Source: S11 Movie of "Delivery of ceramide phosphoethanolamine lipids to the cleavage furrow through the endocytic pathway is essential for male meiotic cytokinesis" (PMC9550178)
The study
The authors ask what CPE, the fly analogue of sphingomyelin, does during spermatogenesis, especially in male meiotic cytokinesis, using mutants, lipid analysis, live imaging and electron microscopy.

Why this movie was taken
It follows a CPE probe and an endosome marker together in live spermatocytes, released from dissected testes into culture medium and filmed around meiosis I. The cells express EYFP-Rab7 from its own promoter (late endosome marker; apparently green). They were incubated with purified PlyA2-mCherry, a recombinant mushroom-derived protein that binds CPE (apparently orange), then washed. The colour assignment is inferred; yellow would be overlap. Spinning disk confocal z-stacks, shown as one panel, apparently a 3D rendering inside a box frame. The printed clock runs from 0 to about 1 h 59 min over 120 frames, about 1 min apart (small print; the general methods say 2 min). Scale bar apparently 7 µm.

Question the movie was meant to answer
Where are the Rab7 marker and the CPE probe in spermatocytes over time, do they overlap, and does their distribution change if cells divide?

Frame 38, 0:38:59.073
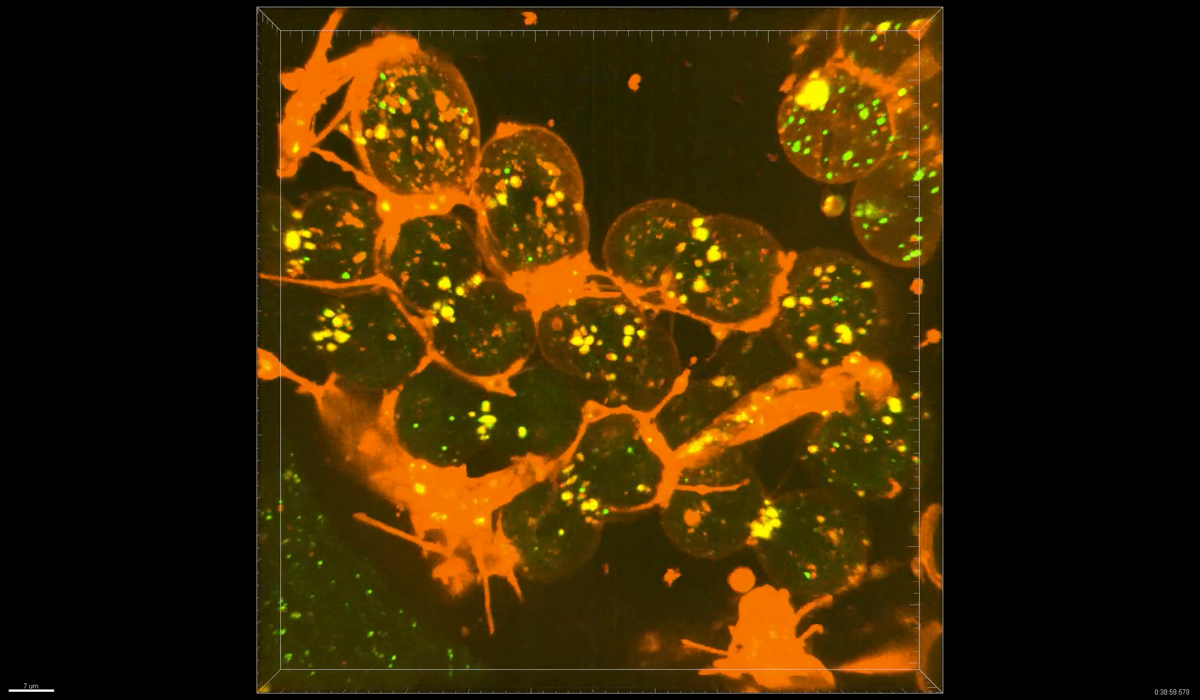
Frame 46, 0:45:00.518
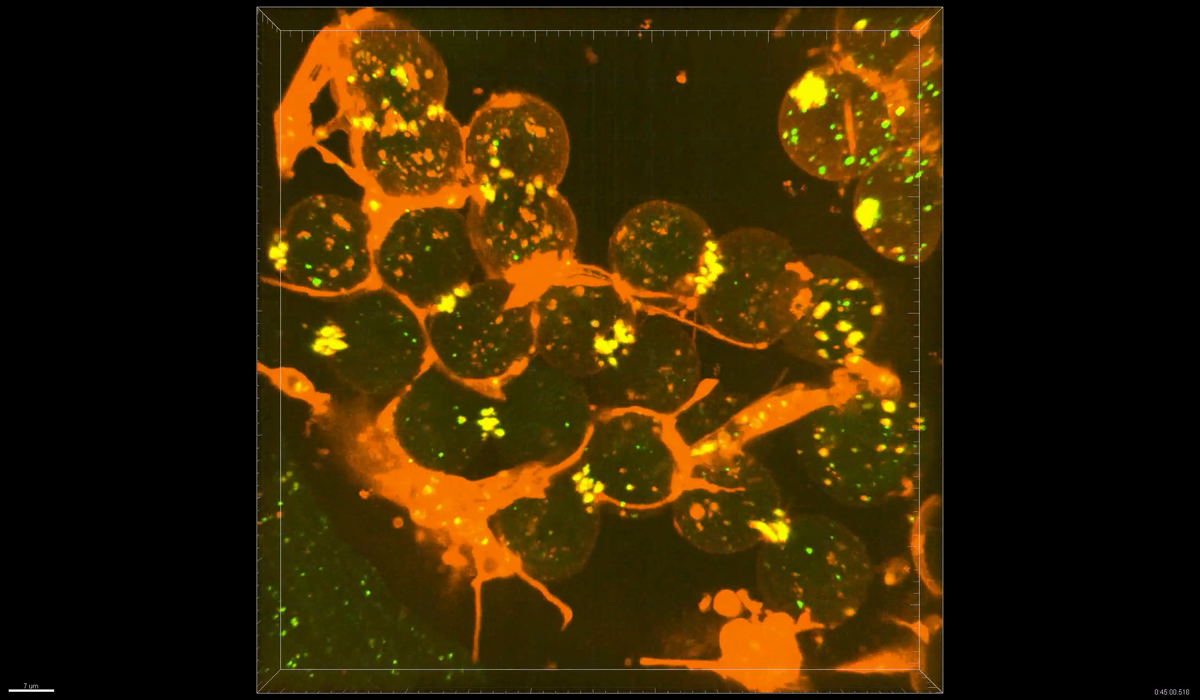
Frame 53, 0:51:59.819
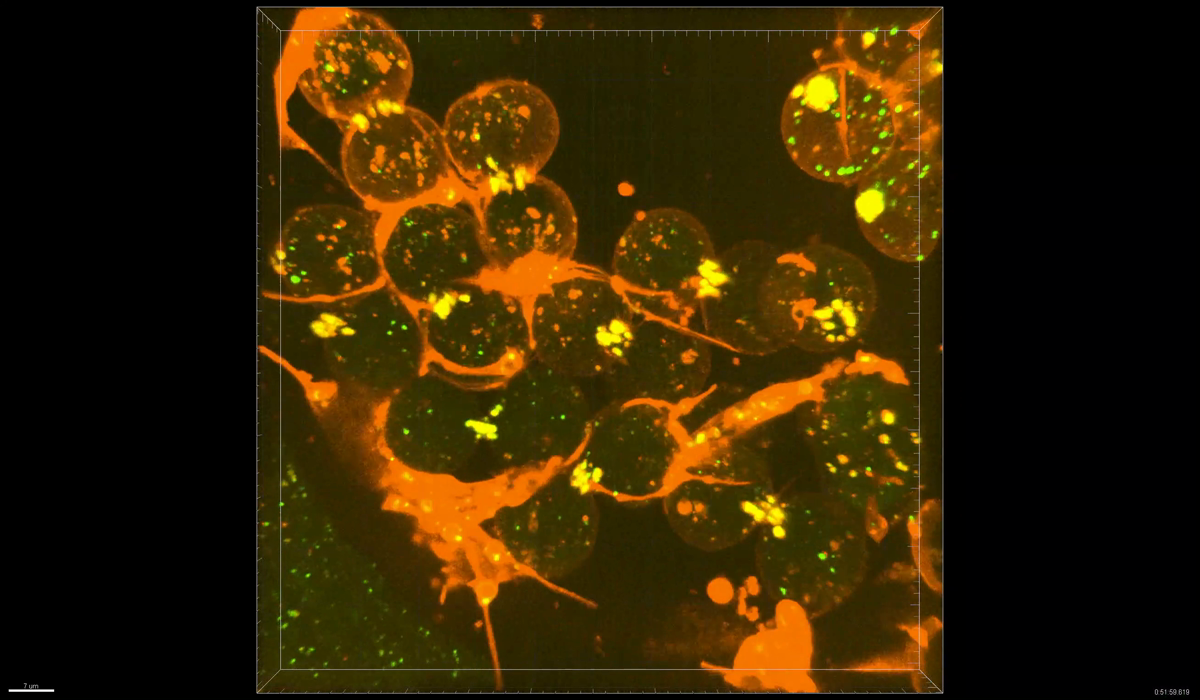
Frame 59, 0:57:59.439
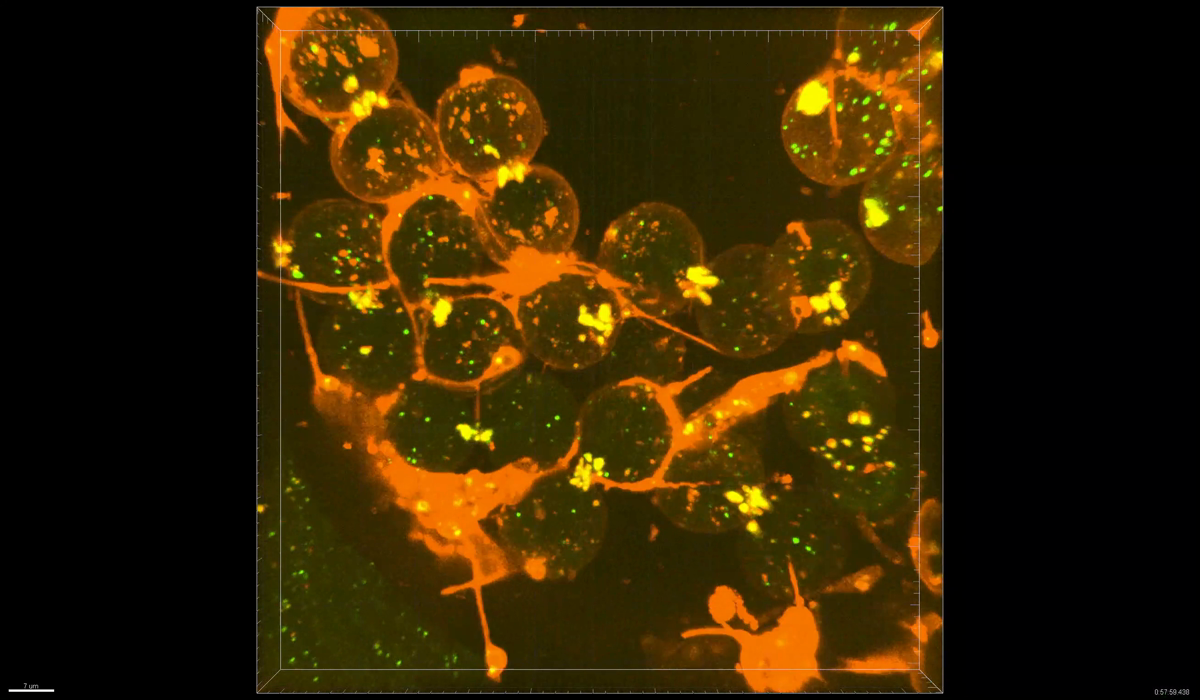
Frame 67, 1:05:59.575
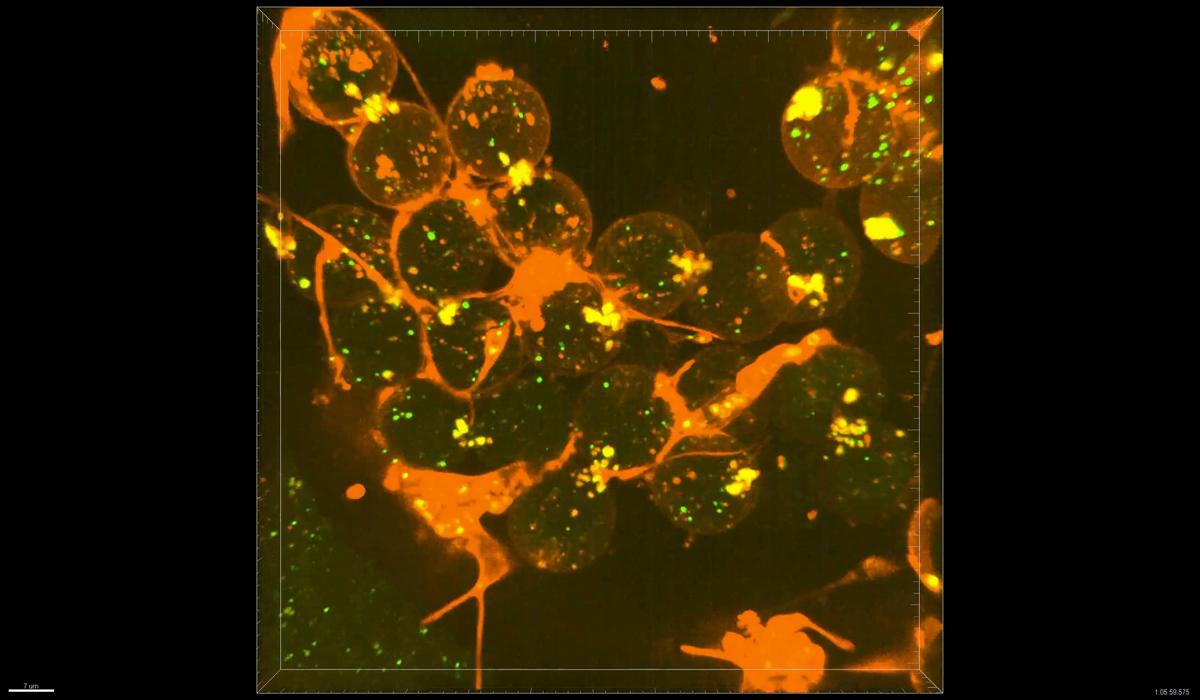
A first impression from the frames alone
Double-positive endosomes form a hollow ring or rosette when the division plane is seen nearly face-on. In the upper right-edge cell, scattered bodies converge on a ring-like group with a relatively empty centre, which then closes into a clump. The cell below it passes through a loose ring and rosette. Other cells show rows in side view, so the row may be a ring seen from the side. Endosomes would then first surround the central spindle rather than enter its core. In fly spermatocytes, peripheral microtubules reaching the equatorial cortex are known to be distinct from interior spindle microtubules inside the membrane envelope. Inference: peripheral microtubules may be the track, placing the endosomes close to the furrow membrane.

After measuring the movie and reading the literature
One brief, loose endosome ring during division
In one of two dividing fly sperm-precursor cells examined, lipid-carrying endosomes briefly form a loose hollow ring before clumping, but in a sister movie with the furrow labelled, large endosomes were already central in two of three cells while the furrow was still wide, so the hollow ring is not a regular stage.

Tests that failed or could not be run come first. The upper cell's loop is not distinguishable from chance in this projection (P 0.09-0.19). No opened movie combines Rab7 with tubulin, so the peripheral-microtubule route is untested. S11 has no furrow label, and its original volumes could not be rotated.

Fly spermatocytes in meiosis I gather their large CPE- and Rab7-positive endosomes at the division site. The first reader thought two late cells, seen nearly end-on, showed the endosomes forming a hollow ring, and inferred a peripheral route close to the furrow membrane.

One of those two cells does something like this. In the upper cell scattered bodies converge over frames 44-50, form an irregular loop with a gap about one body wide at 51-54, then clump by 56. The chance test would usually catch a crisp ring but often miss a loose one. The lower cell passes through a band and two rows, without a clear ring by eye.

The paper prints this arrangement. Fig 6D-F, a cross-sectional projection, appears to be the same cell near frame 53, and there the hollow is clearer. Pure projection chance is therefore less likely for this cell. The passages I read do not name or measure a ring.

S18 labels the furrow with Anillin and shows three cells close to face-on. Large Rab7 bodies are central in the first usable fit in two of three (inner occupancy 0.56 against 0.00 at the ring in B31; 0.25 against 0.06 in C37) and in all three once the furrow has partly closed. Against this, cell A starts with its large bodies near the edge. Counted one by one, small bodies in A and C are spread roughly as an evenly filled disc would be, and only B is central by count. Fig 8A shows one cluster at the furrow edge. In the one FIB-SEM furrow, one cluster is near the middle and one touches the furrow; Fig 7G-I is similarly mixed. None of these is a hollow ring, but arrival position varies, and Anillin appears too late to show the very start.

So a hollow ring is not a regular stage in the few cells that can be checked. My reading, inferred, is that a handful of big bodies converging inside a closing furrow sometimes leave a brief gap. The cause of the movement is unknown here. Measuring radial position at arrival in many cells with tubulin labelled would settle the remaining edge-to-centre possibility. The convergence is reported and this image is already printed in the source paper.

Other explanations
1. The one S11 cell is really hollow, around the interior central spindle. For: Fig 6D-F, apparently the same cell, keeps an open centre in an end-on maximum projection, and a hole there means no bright body at any depth. Against: 1 of 2 cells, gap one body wide, no spindle label. Hollow in this cell about 0.6; a general stage about 0.12.
2. Endosomes ride peripheral microtubules and first line the furrow (first reader). For: cell A (1 of 3) starts peripheral; small bodies in A and C lie outward; a few bodies touch the furrow in S19 and Fig 7; such microtubules exist (PMC4029619). Against: large bodies central at first usable fit in 2 of 3 cells. No opened movie combines tubulin with Rab7, so the track is untested. About 0.1 as the general route.
3. Chance projection of bodies at different depths. For: P never below 0.09. Against: the apparently rotated Fig 6D-F keeps the hole. About 0.25.
4. Imaging artefact. Bodies move smoothly over consecutive frames and merge gradually; saturation can hide gaps but would not make one. Below 0.05.

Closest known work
PMC9550178 (source; passages and figures opened) is nearest: same convergence, and the hollow cross section is printed in Fig 6D-F. Left as new: only naming it and measuring radial position, in 3 cells of S18.
PMC4029619 (Orbit/CLASP; passages opened): peripheral microtubules meet the equatorial cortex and Orbit forms a cortical ring in fly spermatocytes; gives the proposed track, but the passages read are not about endosomes.
PMC4006750 (GOLPH3; passages opened): peripheral and interior microtubules distinguished; Rab11 and PI(4)P organelles gather at the equator; no end-on vesicle ring in the passages read.
PMC5467175 (abstract only): Sara endosomes targeted to the central spindle in fly sensory precursors.
PMC3841192 (abstract only): katanin p60 ring between contractile ring and central spindle in rat cells; a protein, not an organelle.

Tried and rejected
Ring-versus-random test came out non-significant in every frame of the upper cell. It was not run on the lower cell: no ring was visible. Ellipse fits B30 and B34-B37 were visibly off and dropped; the first ellipse script gave no output. S12 was checked for a hollow stage: scattered bodies to frame 28, clump from 30, no ring. S21 rings enclose scattered bodies without a visible endosome circle (not measured). S13 not useful.

